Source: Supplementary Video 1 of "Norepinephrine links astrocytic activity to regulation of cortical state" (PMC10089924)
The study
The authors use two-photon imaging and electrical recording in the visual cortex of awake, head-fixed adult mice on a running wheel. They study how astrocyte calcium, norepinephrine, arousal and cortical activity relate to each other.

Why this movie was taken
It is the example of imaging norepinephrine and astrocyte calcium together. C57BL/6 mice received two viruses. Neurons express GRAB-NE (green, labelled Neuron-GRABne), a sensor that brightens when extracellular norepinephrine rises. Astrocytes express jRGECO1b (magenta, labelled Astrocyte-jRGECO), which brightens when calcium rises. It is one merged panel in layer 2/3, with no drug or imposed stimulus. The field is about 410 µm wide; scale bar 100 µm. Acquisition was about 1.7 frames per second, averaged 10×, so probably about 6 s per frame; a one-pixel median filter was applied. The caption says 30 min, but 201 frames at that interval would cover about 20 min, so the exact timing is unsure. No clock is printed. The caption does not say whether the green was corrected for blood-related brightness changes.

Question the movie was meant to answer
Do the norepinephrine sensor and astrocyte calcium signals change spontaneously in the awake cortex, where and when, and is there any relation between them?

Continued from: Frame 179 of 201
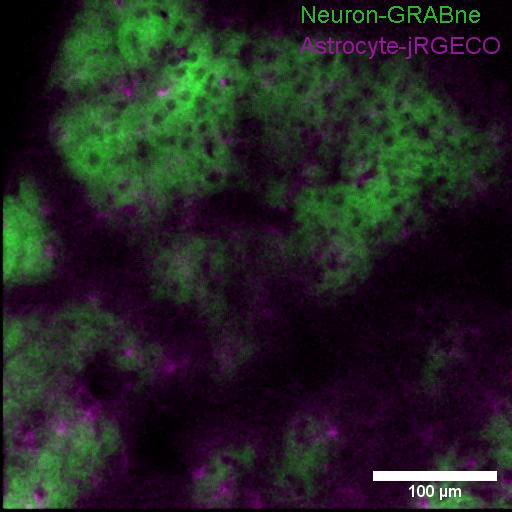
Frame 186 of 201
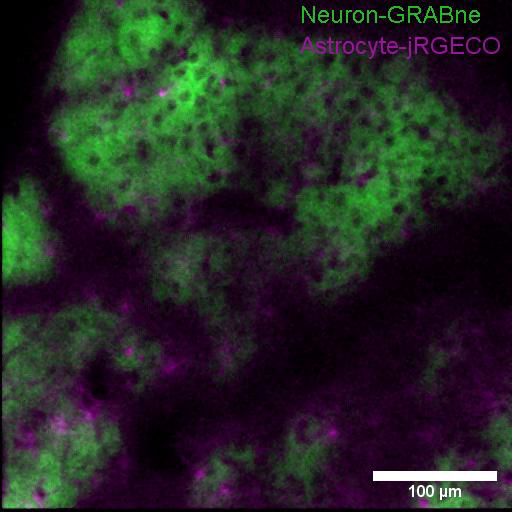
Astrocyte calcium and the norepinephrine sensor rise together toward the end of this interval. After resting through frame 183, astrocytes brighten their jRGECO1b haze by about 5 to 6% over most of the field at frames 184 to 186, without a strong soma firing. In the lower-left neuropil a pale haze spreads around a resting spot in the last frame, above the cell that fired near frame 169; this same patch responded around frame 167, so store release in one astrocyte's processes is plausible. The strip beside the slit, the lower-edge soma and the spots along the upper dark band stay near their resting brightness.

Neuronal GRAB-NE, low at frames 178 to 183, ends about 5% above that level in nearly all of the sensor-bearing tissue. Both signals rising everywhere would fit a modest norepinephrine release acting on astrocytes. The GRAB-NE gain is only about 2% in neuropil far from shadows, however, and margins at frames 183 to 186 show renewed movement, so blood absorption or focus could account for much of it. The next frames should show whether it grows.

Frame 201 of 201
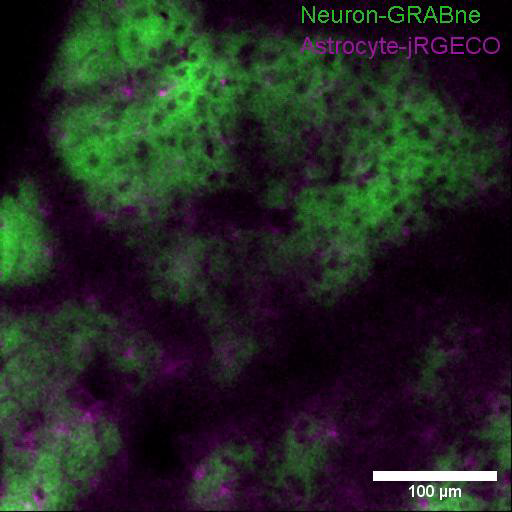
Astrocytes give one more weak field-wide calcium rise and end the recording at rest. The jRGECO1b haze and the pale patch in the lower-left neuropil fade by about frame 190; the haze then rises by about 4% around frames 191 to 194, after another small movement, and returns to its lowest level. No soma fires strongly. The spots along the upper dark band and the perivascular outlines hold steady.

Neuronal GRAB-NE peaks at frame 187, dips with the movement near frame 190, regains that height around frame 194 and then declines slowly. Repeated joint rises suggest a common state change, though optical effects remain possible.

Across the movie, astrocytes raised calcium field-wide about a dozen times. Three of these rises, starting near frames 30, 98 and 165, recruited bright somata and endfeet. Most began within a frame or two of a brain movement and a GRAB-NE dip, and GRAB-NE then recovered, overshooting most clearly after frame 97. The signals are therefore related in time. Whether norepinephrine caused the astrocyte responses is not shown: that needs motion- and blood-corrected traces, running or pupil records, and α1 blockade.

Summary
Locus coeruleus axons release norepinephrine into layer 2/3, where neuronal GRAB-NE reports it. In other work, norepinephrine drives astrocyte calcium release through α1 receptors, and deleting α1A from astroglia abolishes vigilance-linked calcium rises [PMC7710743]. Here, at about 6 s per frame, astrocytes raised calcium weakly but field-wide about a dozen times (around frames 12, 31, 48, 58, 66, 100, 121, 133, 146–152, 167, 185 and 193), by roughly 4 to 20% of displayed brightness. Three of these grew into coordinated bursts, near 3, 10 and 16.5 min (frames 30–38, 98–104, 166–174), in which somata and endfeet fired brightly within tens of seconds after the diffuse rise and then recovered, probably through calcium pumping. Single cells also fired near frames 47, 57, 62 and 77. No bright soma fired for about 6 min between the second and third bursts, although weak field-wide rises continued. Most rises began within a frame or two of a brain movement. GRAB-NE typically dipped at that moment, most strongly beside vessel shadows, and then recovered; after frame 97 it overshot by about 7%, peaking at frames 103–104.

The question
The movie answers this partly. Astrocyte calcium clearly changes spontaneously, as shared field-wide rises and as local events within or between them. GRAB-NE changes too: brief dips at event onset and slower rises, clearest at frames 98–110 and 184–195. The two signals are related in time, GRAB-NE tending to be low just before and high some 6 to 20 s after jRGECO1b. This order need not mean that calcium precedes norepinephrine, because vessel dilation or movement could mask an early rise. Nor is the GRAB-NE rise proven to be norepinephrine: it was about 4% in open neuropil and 11% beside shadows after frame 97, and other work found that blood absorption can explain much of the GRAB signal in layer 2/3 [PMC12119086]. Movement-linked arousal releasing norepinephrine onto many astrocytes is the likeliest reading, but a blood-corrected or insensitive-sensor control, running and pupil records, and α1 blockade are needed to show it.

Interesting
1. Calcium along the strand leaving the vessel-like gap became strongest farther out over 12–25 s in all three bursts (frames 34–38, 100–102, 168–173). Connected endfeet might pass a signal along a vessel. Confidence is good for the order and low for the mechanism. Faster imaging with labelled plasma, astrocyte-specific connexin deletion and diameter measurements would test it and show whether vessel tone changes.

2. Fine processes led and somata followed. In each burst the diffuse haze peaked first (frames 31, 100, 167) and most somata and endfeet peaked one to seven frames later, matching the process-to-soma order reported during locomotion [PMC10278990]. Somata may integrate and fire only after a large enough signal. Confidence is good for the order at this frame rate; fast volumetric imaging and IP3R2 knockout would test the mechanism.

3. The same sites, including the strip beside the slit, the strand and the lower-left astrocyte, fired in all three bursts, while many movements produced only the diffuse rise. Some compartments may be more excitable, and the strength of arousal or recovery since the last burst may set whether they are recruited. Confidence is moderate for repetition and low for gating. Longer recordings with pupil and running, compared with shuffled event times, and α1 blockade would test it.

